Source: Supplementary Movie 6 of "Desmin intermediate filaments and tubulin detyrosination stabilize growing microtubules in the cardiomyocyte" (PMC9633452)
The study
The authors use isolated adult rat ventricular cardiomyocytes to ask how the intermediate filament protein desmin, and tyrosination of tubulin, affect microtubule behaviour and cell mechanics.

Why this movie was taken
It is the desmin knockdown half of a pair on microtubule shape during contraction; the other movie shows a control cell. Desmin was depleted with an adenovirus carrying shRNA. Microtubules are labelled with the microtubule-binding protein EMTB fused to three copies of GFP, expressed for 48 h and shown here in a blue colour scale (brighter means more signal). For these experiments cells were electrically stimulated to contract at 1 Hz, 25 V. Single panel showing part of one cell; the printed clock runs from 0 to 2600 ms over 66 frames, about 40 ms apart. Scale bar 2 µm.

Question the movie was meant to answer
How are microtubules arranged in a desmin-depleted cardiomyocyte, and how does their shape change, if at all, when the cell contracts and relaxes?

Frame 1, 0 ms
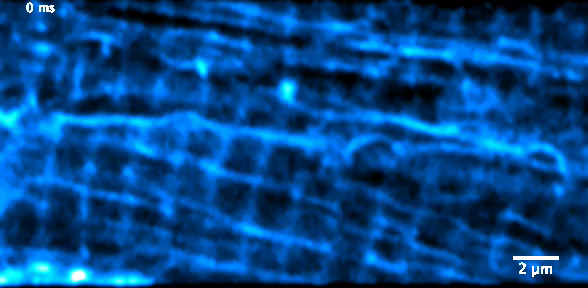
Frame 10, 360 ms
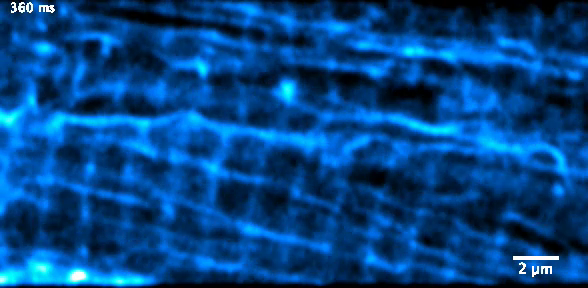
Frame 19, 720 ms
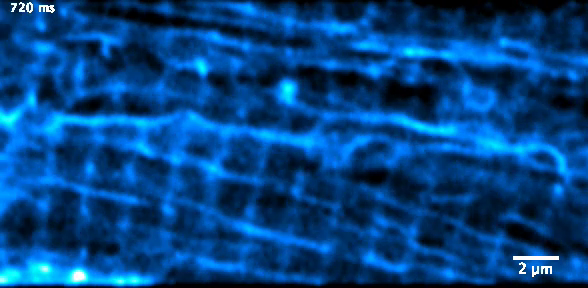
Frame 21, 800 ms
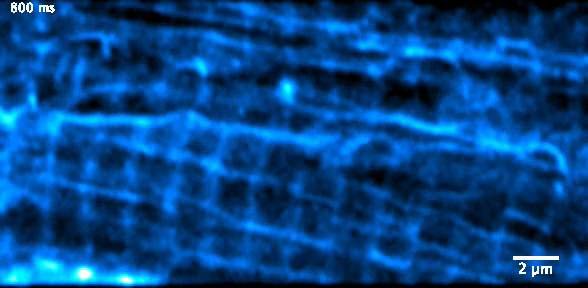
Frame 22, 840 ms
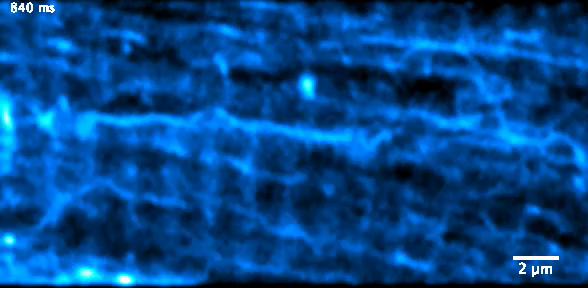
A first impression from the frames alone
The rest before the first beat differs from the rest after it, suggesting that the 800 ms beat followed a pause. Seen: landmarks hold one position from 0 to 760 ms, then after the first beat settle about 0.25 to 0.4 µm displaced in the shortening direction and stay so through 2600 ms. The loop near the starting end is plain after the beat, but before it only a short upright segment lies where its limb would be. The cell is already still at 0 ms, so no beat can have started about 200 ms earlier as 1 Hz pacing would require. Established: rat ventricular myocytes commonly give a potentiated twitch after rest. Inference: the first twitch, larger and slower to peak, may be a post-rest beat, which would explain the unequal beats without invoking a failed pulse alone and would make the second beat the more representative one for buckling.

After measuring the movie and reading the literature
Desmin-depleted cell's first filmed beat followed a pause
In this one heart cell the stillness before the first filmed beat shows that beating had paused beforehand, so the larger first beat is not a settled 1-per-second beat; why it is larger is untested, and the one control cell points the same way less clearly.

What cannot be settled comes first. The movie carries no stimulus record, no calcium signal and only two beats. Whether the larger first beat is rest potentiation, and why the cell was still, are untested. The one supplementary figure from this experiment could not be displayed.

What is seen is clear in this one desmin-depleted cell. For 20 frames its position is constant to within 0.004 µm. After the first beat it relaxes from an offset of 0.62 µm to about 0.21 µm over roughly a second from the beat's start, then holds there until the second beat. So the first reader was right that the rest differs, and partly right that it stays displaced. Most of that displacement is sideways carriage of the field; true shortening is about 0.4%, too small for the band-spacing check to confirm. Slip or focus may contribute, and probably explains why a loop is visible only after the beat: it drops out again briefly at frame 53.

The flat start is the useful part. A comparable beat leaves a measurable creep for about a second. Its absence from frame 1 means that no such beat began in the preceding second, hence none for about 1.8 s before the first filmed one. Steady 1 Hz pacing, or pacing at the movie's own 1240 ms interval, would have left that creep. A pause is therefore likely (82%) in 1 of 1 knockdown cell. The simplest inference is that recording began before stimulation.

The control is weaker support than I first wrote. It shows the displaced rest after its beat, but before the beat it drifts by about 0.05 µm, in the direction of recovery (0.054 ± 0.015 µm/s). The drift is a step after several flat frames and slower than the phase-matched creep (0.181 ± 0.025), so I read it as drift, not relaxation, but it counts against calling both cells still.

Rest potentiation is known in rat heart muscle. Here both first beats are longer, but the control's is hardly larger. The knockdown's lasts 299 ms against 172 ms, and its second beat comes 1240 ms after the first, off a 1 Hz grid. An unpaced first beat or a missed pulse remains possible, so potentiation as the main cause stays near 35%.

The source paper gives no pacing history and does not say which beat was traced. The practical point is small: microtubule shape in this first beat should not be taken as steady state, and one further beat may not be either. That rest and paced diastole differ is established.

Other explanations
1. Pacing ran before frame 1 but pulses failed: also a pause; not separable from late switch-on without the log. About 20%, included in the pause claim.
2. Beat 1 was unpaced and a pulse about 1 s before beat 2 (near 1040 ms) fell on its peak and prolonged it. For: off-grid interval, long plateau. Against: no separate second upstroke; all columns move within one frame, so no slow wave crosses the field. About 25%, compatible with a pause.
3. Slip, drift or focus as the sole cause of the displaced rest: about 20%. For: mostly translation, loop change, lasting offset, transverse drift, spacing change unresolved. Against: small strain 0.37 ± 0.05% decaying after each beat. Even so, the flat frames 1-20 still argue for a pause.
4. Desmin-specific slow relaxation: about 5%. Residual shortening is about 3% of peak in the knockdown and 2-3% in the control, one cell each.
5. Alternation of large and small beats: two beats cannot test it; by itself does not predict the flat start. About 5%.
6. Splice or bleaching: no repeated frames, smooth dimming. Under 3%.

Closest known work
Nearest opened: PMC9029478, rat right atrial strips; after a 60 s pause the first twitches exceed those before. Same: post-rest potentiation. Differs: atrial, isometric, pause known, compared with pre-pause beats.
PMC5556151 (opened): rat ventricular myocytes; diastolic calcium during 2 Hz stimulation slightly above rest and rising with rate. Same: rest differs from paced diastole. Differs: calcium, no length or microtubules.
PMC6917588 (opened): rat ventricular cells; quiescent cell as calcium baseline and about 10 steady-state twitches averaged. Practice only.
PMC9633452 (source, opened). Source ref. 31 on buckling not opened.
Left as new: only that this particular movie starts after a pause, a caveat on the recording, not biology.

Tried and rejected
Small landmark templates lost lock at large shifts. Cumulative flow strain rejected at rest. Loop 'just outside the frame' rejected. 'Both cells equally still' and 'no plateau' from my first draft withdrawn after the per-frame test. Band spacing too coarse to confirm shortening. Field-crossing wave not seen at onset. Literature searches gave few direct matches for ventricular post-rest shortening.

